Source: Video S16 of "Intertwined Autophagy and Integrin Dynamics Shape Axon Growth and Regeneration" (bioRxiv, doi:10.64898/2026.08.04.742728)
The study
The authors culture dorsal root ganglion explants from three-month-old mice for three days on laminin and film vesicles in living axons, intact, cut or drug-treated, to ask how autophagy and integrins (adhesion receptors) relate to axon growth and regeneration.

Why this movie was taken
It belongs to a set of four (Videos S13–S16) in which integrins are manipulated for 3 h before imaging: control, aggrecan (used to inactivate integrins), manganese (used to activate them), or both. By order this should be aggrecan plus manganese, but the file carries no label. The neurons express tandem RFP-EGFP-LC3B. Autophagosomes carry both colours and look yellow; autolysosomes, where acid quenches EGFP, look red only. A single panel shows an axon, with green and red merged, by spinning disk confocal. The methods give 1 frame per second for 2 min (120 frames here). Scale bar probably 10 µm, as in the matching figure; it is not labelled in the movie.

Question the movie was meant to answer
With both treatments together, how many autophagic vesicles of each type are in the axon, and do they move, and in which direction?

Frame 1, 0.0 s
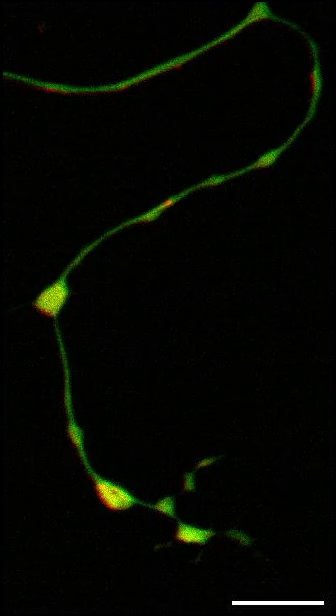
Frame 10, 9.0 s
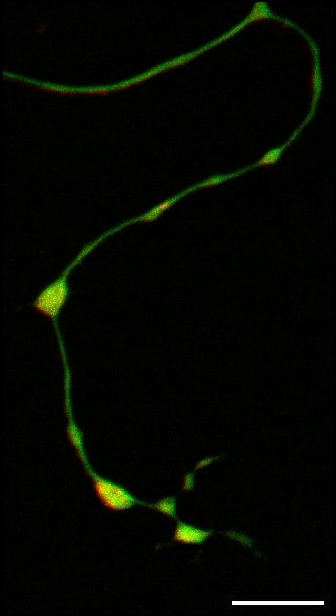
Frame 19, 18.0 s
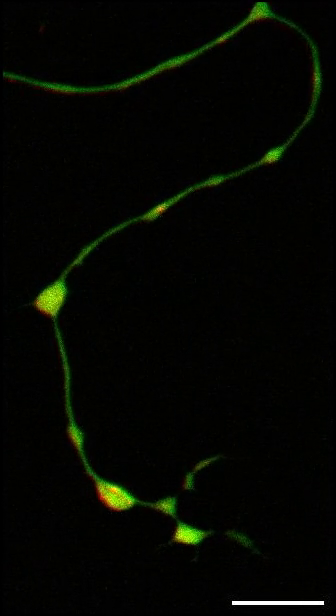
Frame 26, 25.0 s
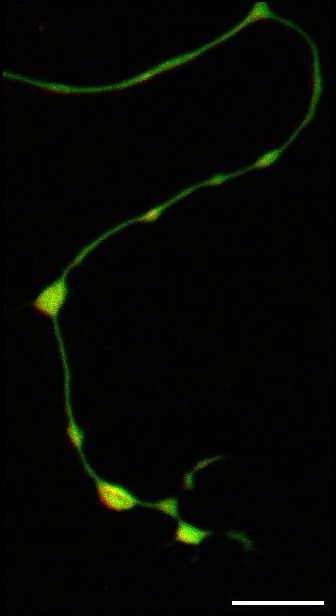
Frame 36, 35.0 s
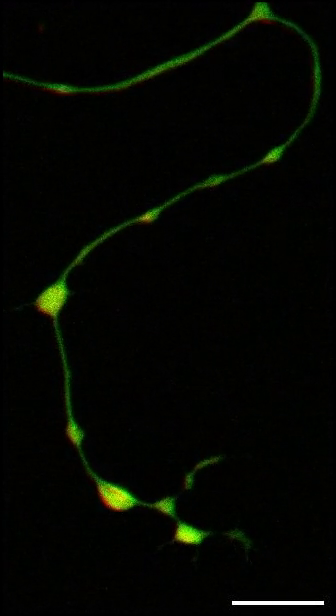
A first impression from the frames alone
An RFP-rich vesicle (candidate autolysosome) creeps tipward for most of the movie, against the somaward traffic. Frames: one compact RFP-rich spot can be followed almost continuously for about 14 µm tipward (10 µm bar assumed). It creeps below 0.1 µm/s at first, makes runs near 0.4 µm/s around 65-76 s, then slows. Other RFP-rich vesicles in the same axon make net somaward progress at 1-2 µm/s. Known: mature autophagic cargo in axons is usually described as dynein-driven and somaward. Inference: the speed is low for fast kinesin transport and the movement is persistent. Opposed motors could explain it, as could attachment to a slowly sliding microtubule or actin-based structure, or local delivery of degradative capacity toward the tip. Earlier notes say similar tipward vesicles occur in companion axons, so it may be a general property of these adult axons rather than an effect of the treatment.

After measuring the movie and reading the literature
A red autophagy vesicle creeps toward the axon tip
One red-rich, probably acidified autophagy vesicle in one axon really does crawl about 14 µm toward the tip in two minutes, but the paper already prints this track in a figure and counts about a quarter of such vesicles as moving that way.

What cannot be tested comes first: there is no lysosome marker, pH probe, motor inhibitor or microtubule label, so the vesicle's identity and the cause of its movement are inference. What follows concerns one vesicle in one axon.

Autophagic vesicles in axons are usually pictured as carried to the cell body by dynein. The first reader noticed a red-rich vesicle creeping the other way. It is real. After correcting a 2.5-pixel offset between red and green, it advances 14.0 µm toward the tip in 119 s; a tracker using red alone gives 14.2 µm. It moves at 0.085, then 0.24, then 0.077 µm/s and stops at the neck of the large swelling, with pauses and short runs, one of about 1.5-1.8 µm in two frames.

The axon does not carry it: nearby shaft shifts 0-0.33 µm while the vesicle covers 2-9 µm. That excludes drift and bulk sliding (1-100 µm/h in cultured neurons), but not a ride on one unlabelled filament. Its green per red is 0.08-0.53 against about 2.2 for the diffuse reporter: autolysosome-like, with some EGFP left, and no reliable maturation on the way.

"Against the somaward traffic" holds partly. In the proximal 10-27 µm, line detection finds 4 fast streaks somaward and 0 tipward; around the vesicle itself it finds none either way. The authors' pooled count in this condition is balanced, 26.69% of autolysosomes anterograde and 26.5% retrograde.

Tipward red-rich vesicles appear in 2 of 3 companion movies, control and manganese but not aggrecan; the slow, nearly reversal-free crawl appears in 0 of 3. Tipward movement thus does not require the combined treatment, and no treatment effect can be claimed from one axon each.

The source paper already holds the finding. Fig. 6A prints this axon and this track; Fig. 6E and Table S5 count the class, and Fig. 2G with Table S1 gives 18-19% in untreated axons. Only this vesicle's speed profile is unreported, and it is unremarkable: anterograde LC3 vesicles in rat optic nerve average 0.32-0.36 µm/s, slower than retrograde.

The likeliest account is motor-driven transport slowed by opposing motors, drag or tethering. Two measurements weaken the details: back-steps are few and tiny, where a kinesin-dynein contest on these vesicles is reported to give reversals, and speed barely follows local calibre (r -0.24). The observation is sound, and ordinary.

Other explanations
(1) Drift, axon stretch or bulk sliding: against, nearby shaft moves 0-0.33 µm while the vesicle moves 2-9 µm; bulk translocation is described as 1-100 µm/h versus about 425 µm/h here. About 2%.
(2) Cargo on a single sliding microtubule or slow actin structure: no test possible without a track label; pauses and the two-frame jump fit motors better. About 10%.
(3) Red/green misregistration: real (2.5 px), but the red-rich state survives correction and ±0.5 px variation. Under 3%.
(4) Partly acidified vesicle (amphisome) rather than full autolysosome: residual EGFP supports it; G/R 4- to 20-fold below diffuse reporter opposes an unacidified one. About 35%, compatible with the main explanation.
(5) Local delivery of degradative capacity: a function, untested; the vesicle stops at the swelling neck, about 35 µm of axon short of the tip.
(6) Axis reversed: against, the branching terminal end is in frame and the paper marks the tip at that end. Under 3%.

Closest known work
Nearest: source preprint 10.64898/2026.08.04.742728 (opened): same axon, same track in Fig. 6A, class counted in Fig. 6E. Left as new: only the speed profile of one vesicle.
PMC11134632 (opened, passages): LC3 vesicles in rat optic nerve in vivo; 85% of movers retrograde; anterograde mean 316-360 nm/s, slower than retrograde. Differs: CNS, in vivo, autolysosomes not separated in the passages read.
PMC10304398 (opened, passages): kinesin and dynein both on axonal autophagic vesicles; JIP3/4-ARF6 imbalance gives tug-of-war with pauses and reversals. Differs: human iPSC neurons, LRRK2 mutations; reversals are largely absent here.
PMC5544698 (opened, passages): bulk forward movement of microtubules and docked mitochondria in chick sensory axons, about 13-18 µm/h. Differs: coherent and far slower.
Not opened (titles and openings only): PMC9452499, PMC8938454, PMC6927751, PMC11156585, PMC13734103, on outward lysosome transport and its adaptors.

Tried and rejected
Drift or shaft sliding (rejected). Misregistration as source of the red colour (offset real, rejected). Yellow-to-red maturation en route: broad-window ratio falls 0.9 to 0.3, but narrow-component ratio wanders 0.1-0.5 without a steady trend, dropping to 0.08 only as it reaches the swelling, where background fitting is unreliable; not claimed. Speed set by calibre: r -0.24, weak. Tracker error at 66-68 s: red-only tracking agrees. Fast somaward streaks through the vesicle's own stretch: none detected above shuffle control at 53-93 µm, so not claimed there. Slow reversal-free counterpart in companion movies: 0 of 3.

